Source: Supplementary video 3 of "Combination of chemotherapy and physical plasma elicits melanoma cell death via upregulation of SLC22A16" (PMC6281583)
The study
The authors treat cultured melanoma cells with chemotherapeutic drugs (doxorubicin, epirubicin, oxaliplatin or vorinostat), with a short exposure to cold physical plasma (an ionised argon gas jet that delivers reactive oxygen and nitrogen species), or with both, and test how the tumour cells and added immune cells respond.

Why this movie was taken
It is one of three time-lapse videos of human SK-MEL-28 melanoma cells co-cultured with human THP-1 monocytes. Melanoma cells received 0.1 µM drug for 24 h and/or plasma for 30 s; monocytes were added 6 h later. Red: THP-1 cells pre-loaded with CellTrace Far Red. Green: Sytox Green, which stains dead cells. Melanoma cells carry no label of their own; no separate grey transmitted-light image is evident in the frames. Single panel. The paper states imaging every 30 min for 72 h, but this file has only about 32 frames, so its real interval and span are unsure. No clock or scale bar is visible. Which treatment this video shows is not stated in the available text.

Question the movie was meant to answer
How do the monocytes move, and does the amount and location of cell death in the co-culture change over time?

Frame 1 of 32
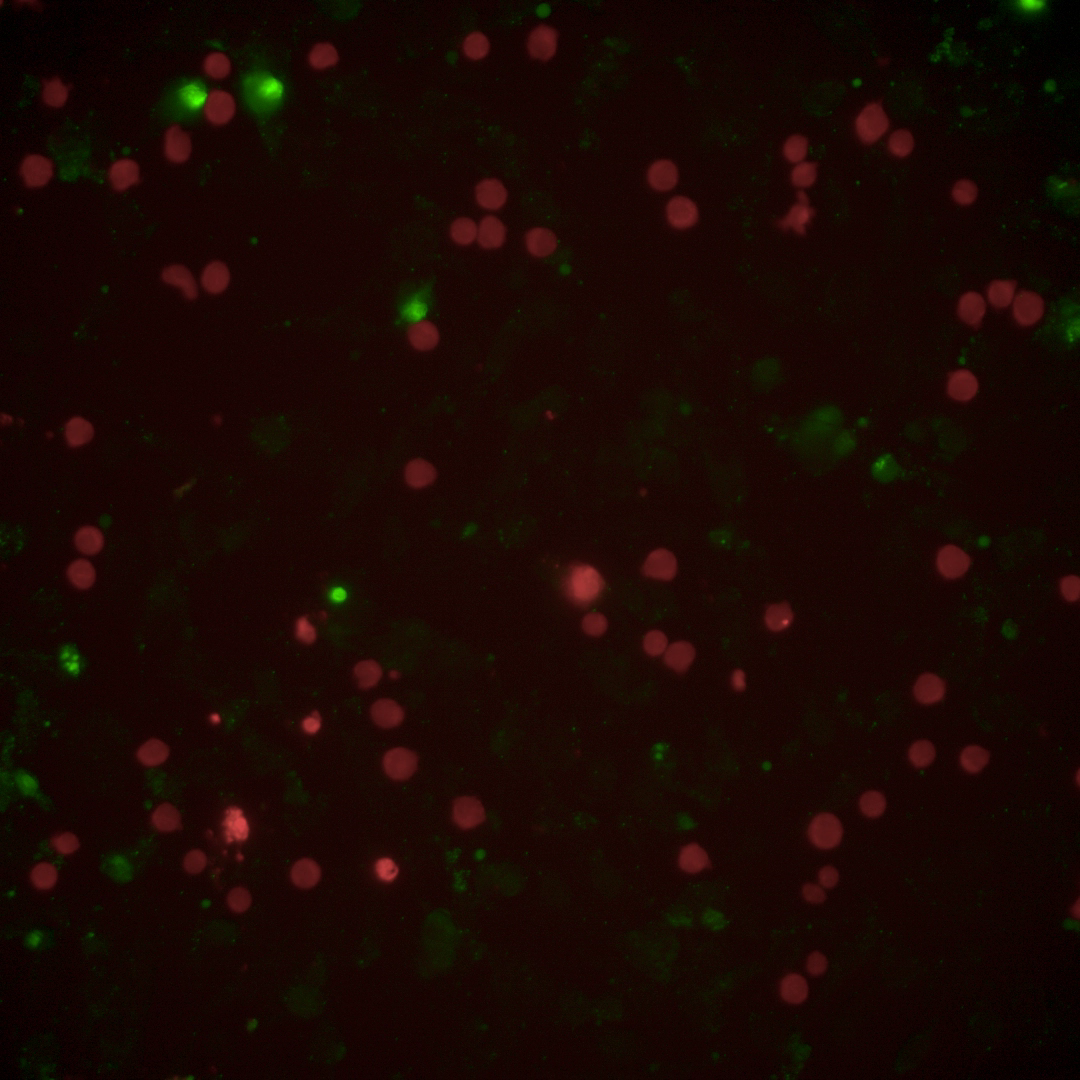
This co-culture pairs adherent SK-MEL-28 melanoma cells, which carry no label, with THP-1 monocytes, a leukaemia-derived line that normally grows as round, loosely attached cells. CellTrace Far Red binds covalently to proteins inside the monocytes, so it marks them and any fragments they shed. Sytox Green enters only cells whose plasma membrane has failed and brightens on binding DNA, so it reports late death in either cell type. Drug and plasma can injure tumour cells, and injured cells may release signals that attract or activate monocytes; the movie asks whether monocytes move toward tumour cells and whether death follows.

At the start, most of the roughly 70 monocytes are round, smooth and scattered singly or in small groups, with little sign of spreading or polarisation. A few are irregular, and several are shrunken, brightly labelled or fragmented without strong Sytox signal, so they are probably apoptotic with membranes still largely intact. Sytox marks only a handful of strongly stained cells, including one with a clumped, broken-up nucleus. Fainter, broad patches probably outline melanoma cells through autofluorescence or weak dye uptake, so I would not count them as dead. Monocytes touch two of the bright dead cells, but one frame cannot separate attraction from chance settling.

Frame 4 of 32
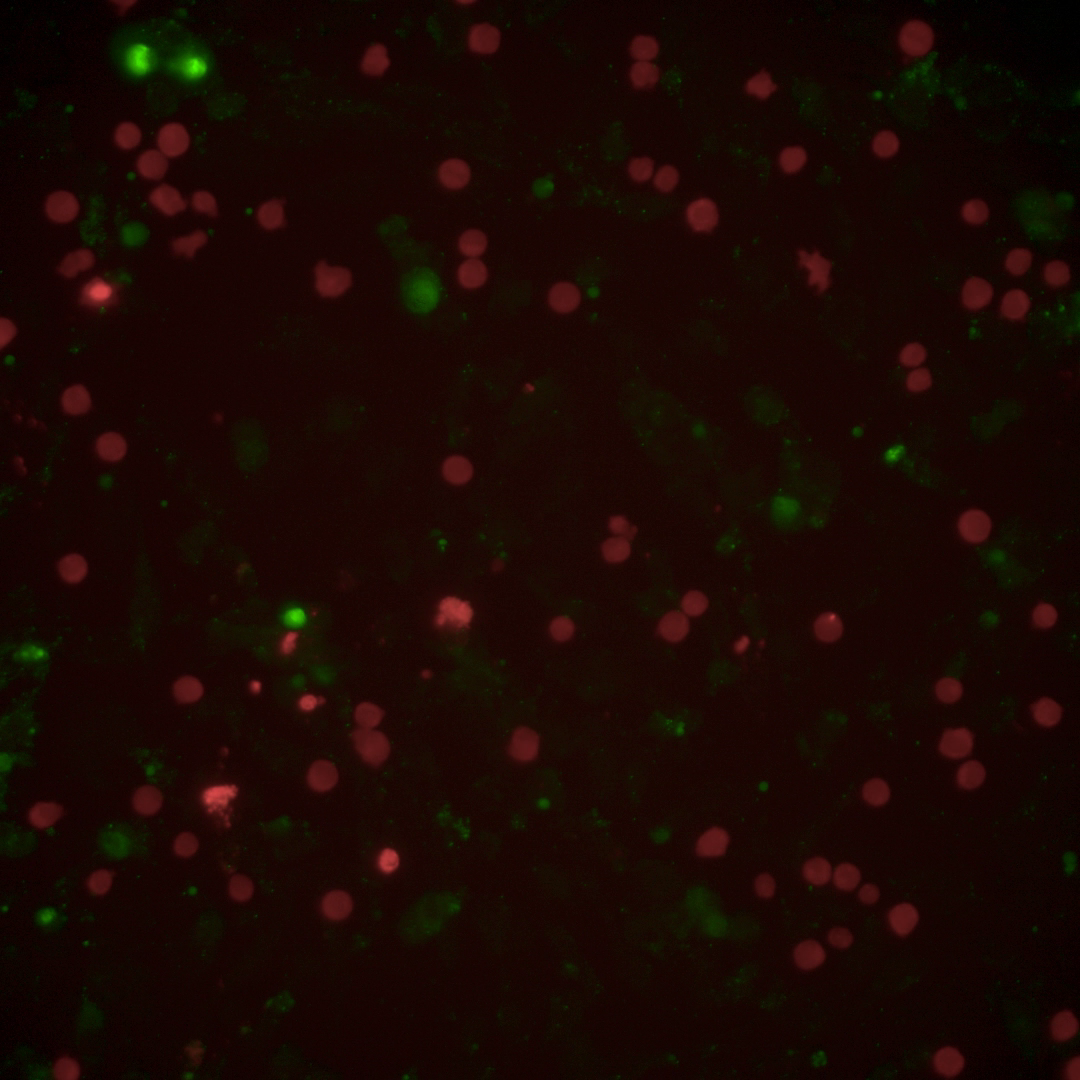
The monocytes are mobile and dividing, and they show no shared direction. Most stay round, as loosely attached cells that crawl weakly or drift would, and some of the new pairs are sister cells: right of the field and near the centre, large isolated monocytes are each replaced by two smaller bodies that together hold about the same CellTrace. Labelled cells rise from about 70 to 85 on this account, probably helped by entry or settling. A minority become irregular, especially in the upper-left group, and one at upper right carries several short protrusions, suggesting active actin-driven shape change. The monocytes touching the Sytox-bright cells have since separated from them, so those early contacts were not lasting captures.

Death advances mainly within the labelled monocytes. The large, bright central one turns lobed and moves several cell diameters without strong Sytox uptake, consistent with apoptotic blebbing before membrane failure. Another intensely labelled cell has appeared at upper left.

Strong Sytox staining has not clearly increased. The paired bright cells shift together, so they are probably poorly anchored. The one beside the departed monocyte loses its compact focus and becomes a broad, dimmer round body, which suggests a cell rounding up rather than a fixed dead nucleus.

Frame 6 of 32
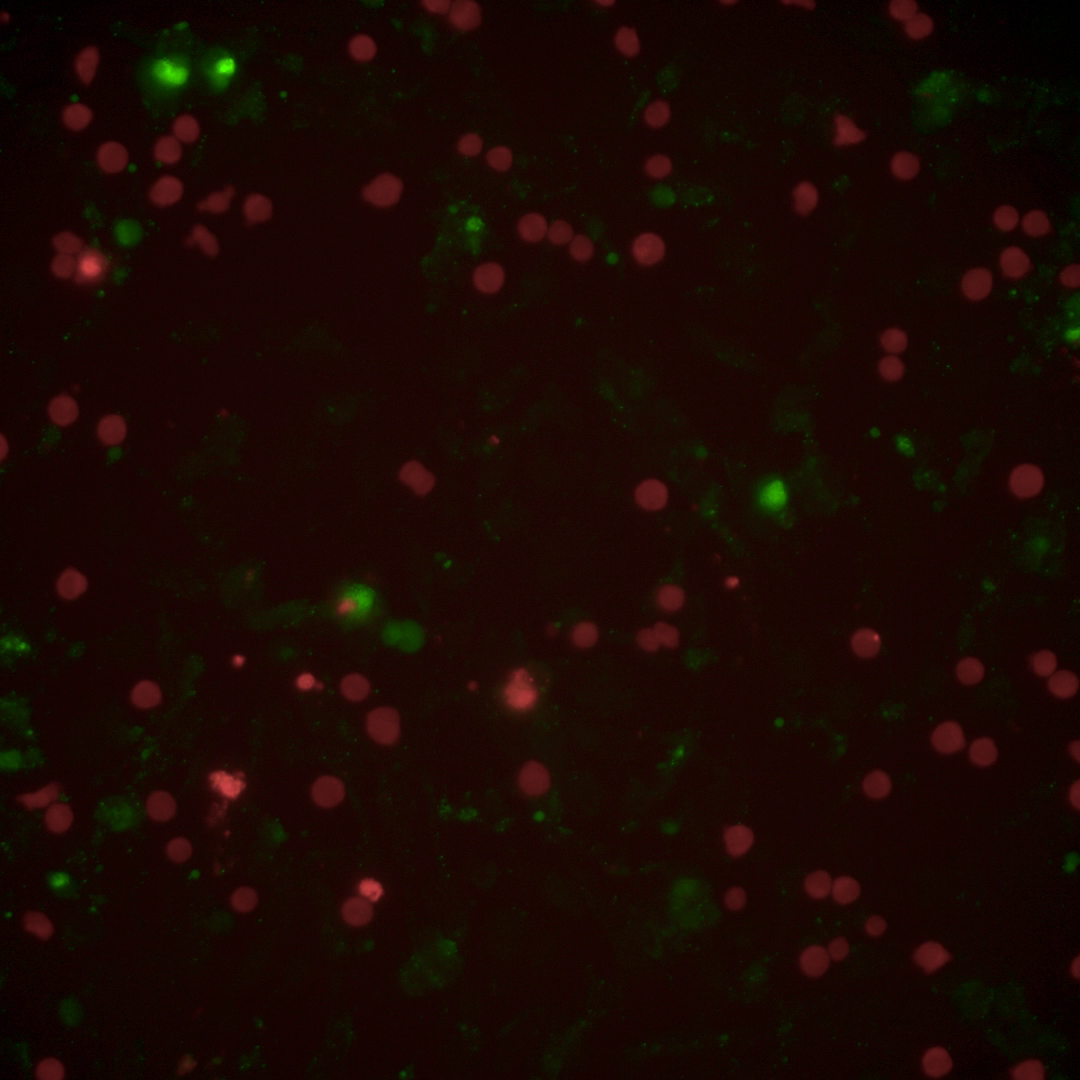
An unlabelled, presumably melanoma, cell right of centre rounds up and grows steadily brighter across the interval. That could be early Sytox entry, but a living cell that rounds and thickens would concentrate its own faint signal in the same way, so I would not yet call it dead. In the lower-left cluster, the bright Sytox-positive cell broadens and becomes mottled while a CellTrace-rich fragment stays with it through several cell diameters of movement. The pair could be a dead monocyte with both dyes, or monocyte debris stuck to or engulfed by a tumour cell.

The central lobed monocyte moves on, becoming compact and granular but gaining little Sytox. A faint unlabelled patch beside it suggests it is probably being carried on, or in, a moving melanoma cell.

The upper-centre cell that had rounded is again a small focus among granules in a spread body, so its rounding was reversible and it is probably alive.

Monocytes keep dividing, with two more large round ones near the top each replaced by a pair, and the cells otherwise regroup without converging on the brightening cell. The spiky one has probably retracted its protrusions, implying transient actin activity.

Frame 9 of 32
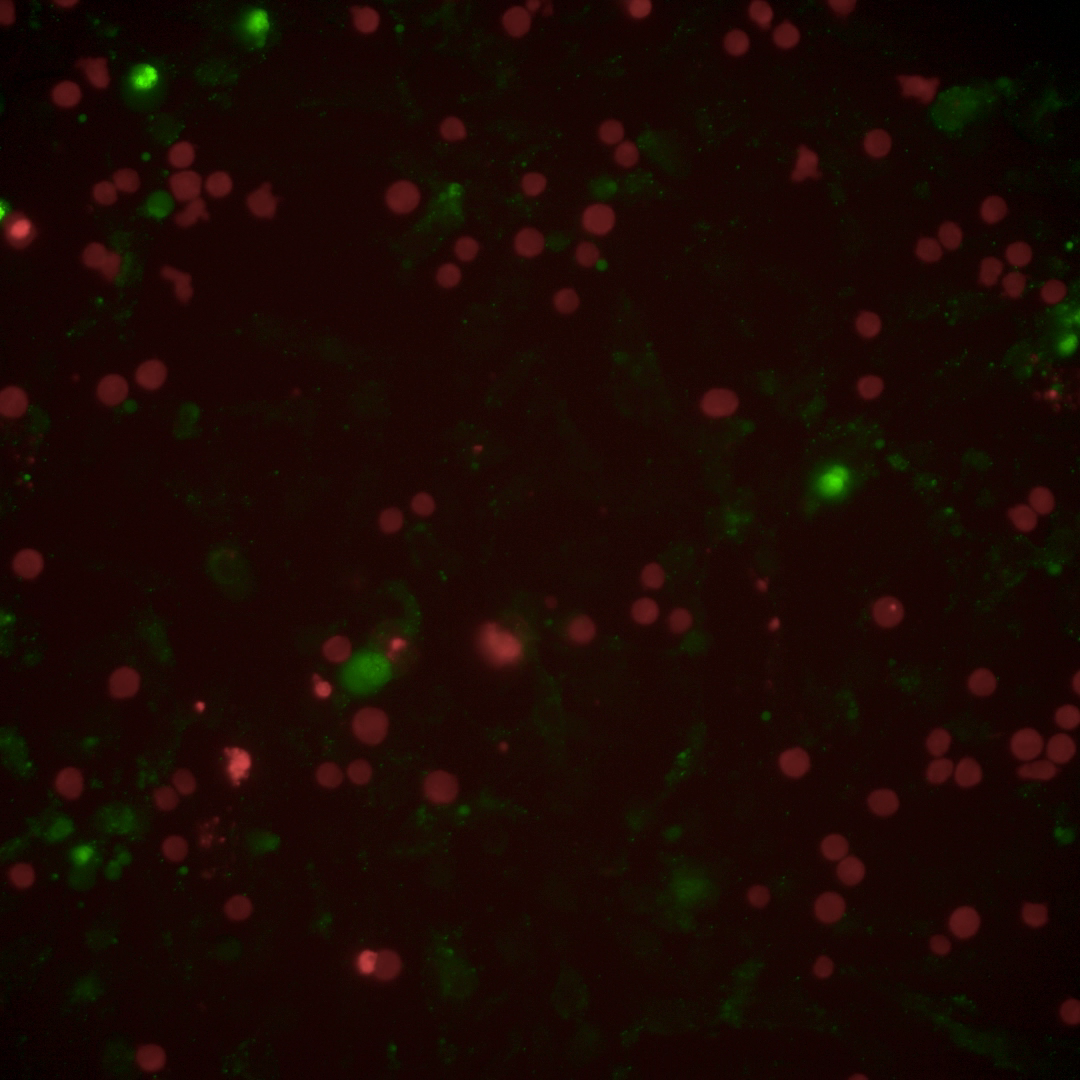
The lower-left pair has come apart, showing that the Sytox signal and the CellTrace fragment belonged to different bodies. The bright cell merges in view with its smooth neighbour, leaving one large, evenly stained oval, while the fragment remains with a faint unlabelled cell with a curved extension. This weakens my dead-monocyte reading and favours monocyte debris held on, or taken up by, a probable melanoma cell. The two upper-left Sytox-bright cells also separate, so their earlier joint shift did not mean attachment.

The rounded cell right of centre is now a compact bright focus within a faint granular body. A stained nucleus after membrane failure would look like this, but so might a rounded living cell, and only a lasting, fixed nuclear stain would decide. The central dying monocyte still excludes Sytox.

The monocytes are proliferating: labelled cells now number about 100, further large ones near the top and at lower left split into pairs, and the typical cell carries about 30% less CellTrace than at the start, as sharing dye between daughters predicts. They gather mainly with one another, without converging on the bright cells. One stays bound to a bright CellTrace fragment as the pair turns, suggesting firm adhesion, perhaps to an apoptotic neighbour. Several upper monocytes are angular or spiky, so active shape change continues in a minority.

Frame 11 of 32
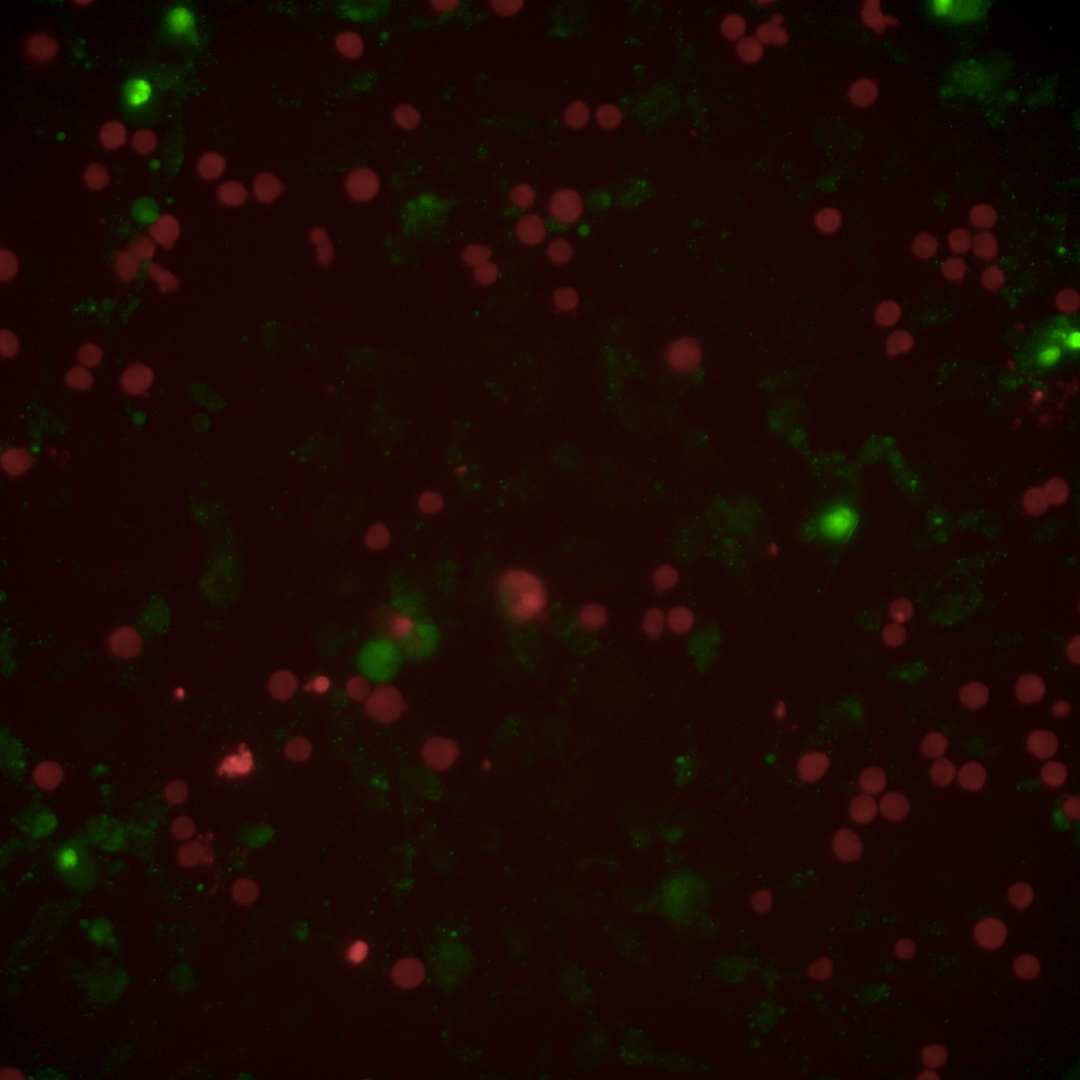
No clear new membrane failure occurs inside the field. The strongly Sytox-stained cells at the upper and right edges lie at the boundary and may simply have moved into view. The bright, rounded cell right of centre keeps its compact focus while shifting away from surrounding granular patches; a loosened dead cell or a living rounded one could do this. The central dying monocyte is now a broad body with a brighter focus and still takes up little Sytox, so its membrane is probably largely intact.

The lower-left oval resolves into two round bodies beside the CellTrace fragment, so the earlier merging was overlap or brief contact. The monocyte near the bottom has also parted from its bright fragment, weakening my firm-adhesion reading.

Intact monocytes still cluster mainly with one another, on the right side, and some of these contacts are between new sisters: one large right-hand monocyte with a bright internal speck splits into two, and the speck stays in one daughter. A spiky one at upper right rounds up, supporting transient actin-driven protrusion. Another reaches granular CellTrace debris at lower left, but uptake is not evident.

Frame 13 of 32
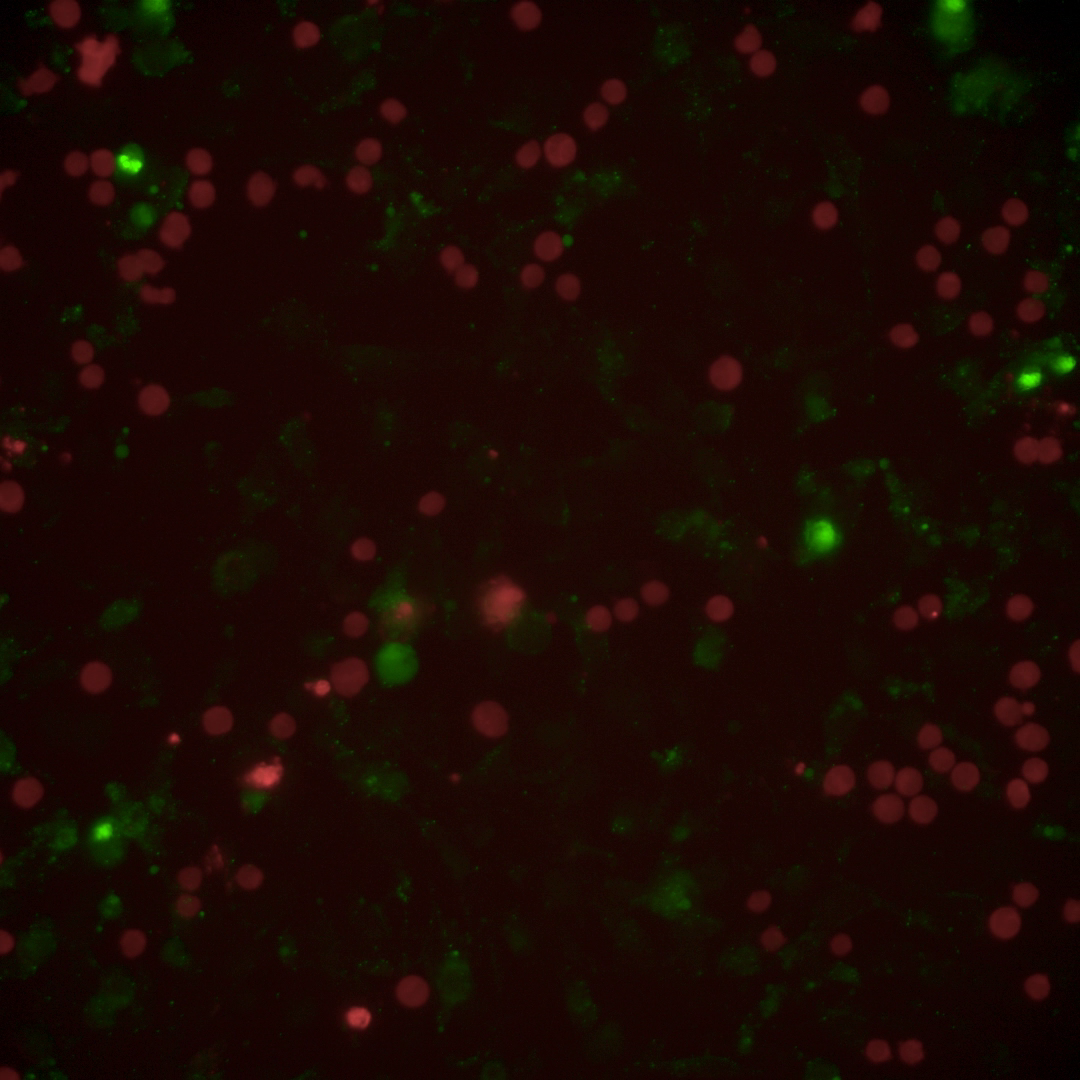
Death does not visibly spread inside the field: no new cell takes up strong Sytox. The upper-left dead cell's stain splits into two or three bright clumps, consistent with collapsing chromatin, as it comes to lie beside a monocyte. The central dying monocyte changes from lobed to ragged and granular but still gains little Sytox, so blebbing probably continues with its membrane largely intact.

In the lower-left group, the CellTrace fragment now lies over the fainter Sytox-positive body, with a haze around it. That fits attachment or uptake, though overlap in depth would look the same. Nearby, another bright, fragmenting monocyte and a faint probable melanoma cell move into contact.

The monocyte beside granular debris has left it behind, arguing against uptake there. Intact monocytes loosen one right-hand cluster and tighten another, so contacts among them remain reversible. A large, irregular monocyte enters at upper left, suggesting active spreading or early blebbing.

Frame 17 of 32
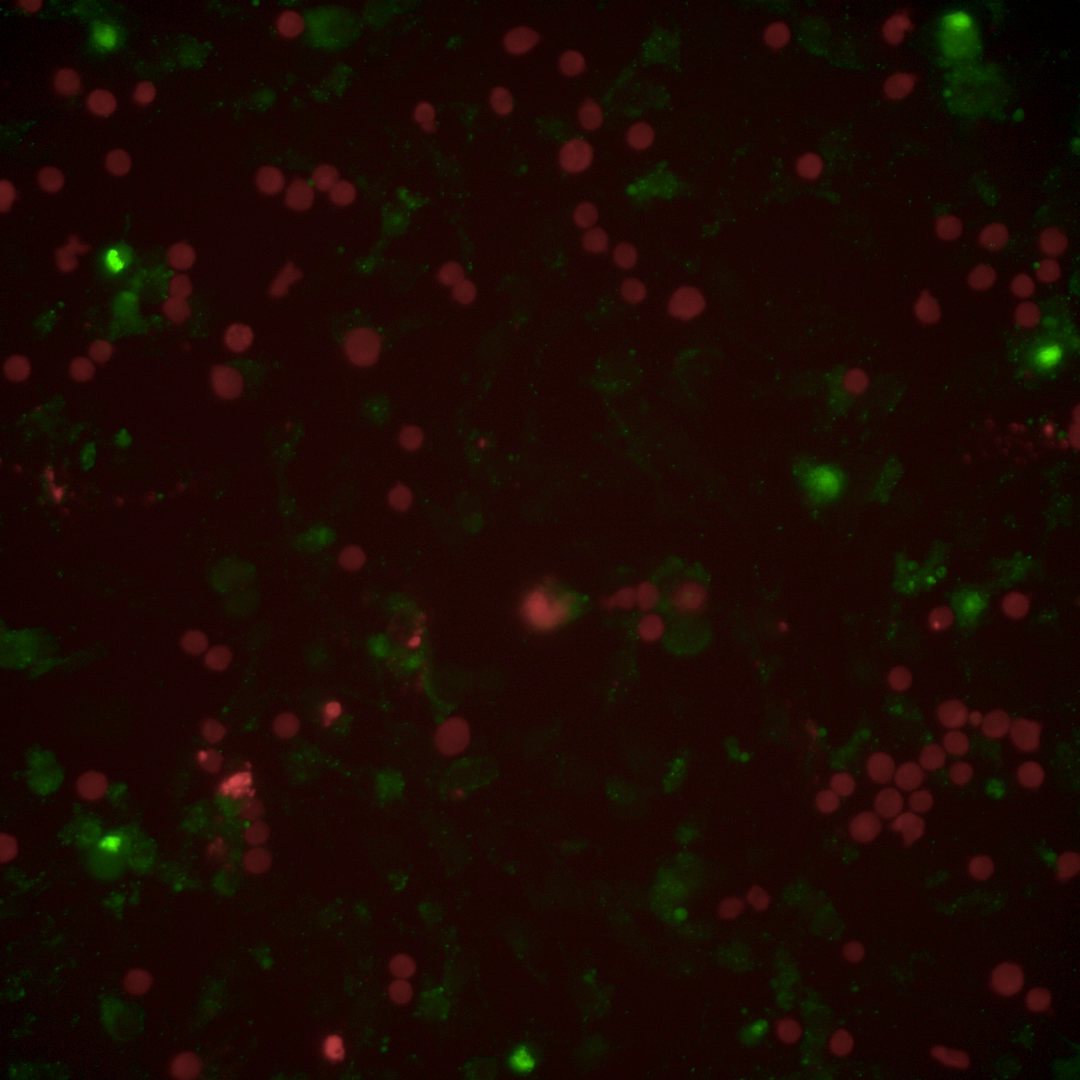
Monocyte aggregation is becoming more persistent, while membrane failure spreads little. At lower right, small groups merge and hold as one cluster of well over a dozen mostly round monocytes, favouring monocyte-to-monocyte adhesion. At lower left, several gather beside the fragmenting monocyte, possibly drawn by its signals. Others contact a faint, probable melanoma cell right of centre, without strong Sytox uptake there. A large monocyte probably leaves the lower-left group, briefly touches changing neighbours and travels several cell diameters, which suggests individual movement rather than shared drift.

Dead monocytes are disintegrating: CellTrace debris at both side edges disperses into strings or patches of granules, perhaps pulled along by melanoma cells. The central dying monocyte moves with an adjoining, pointed unlabelled cell, supporting carriage by a tumour cell.

One right-hand cell brightens modestly with Sytox, possibly early permeabilisation; the bottom-edge one moved into view. The smooth lower-left oval is lost abruptly, leaving small lobes and a granular, extended cell, so it either broke up or was a rounded living cell that respread.

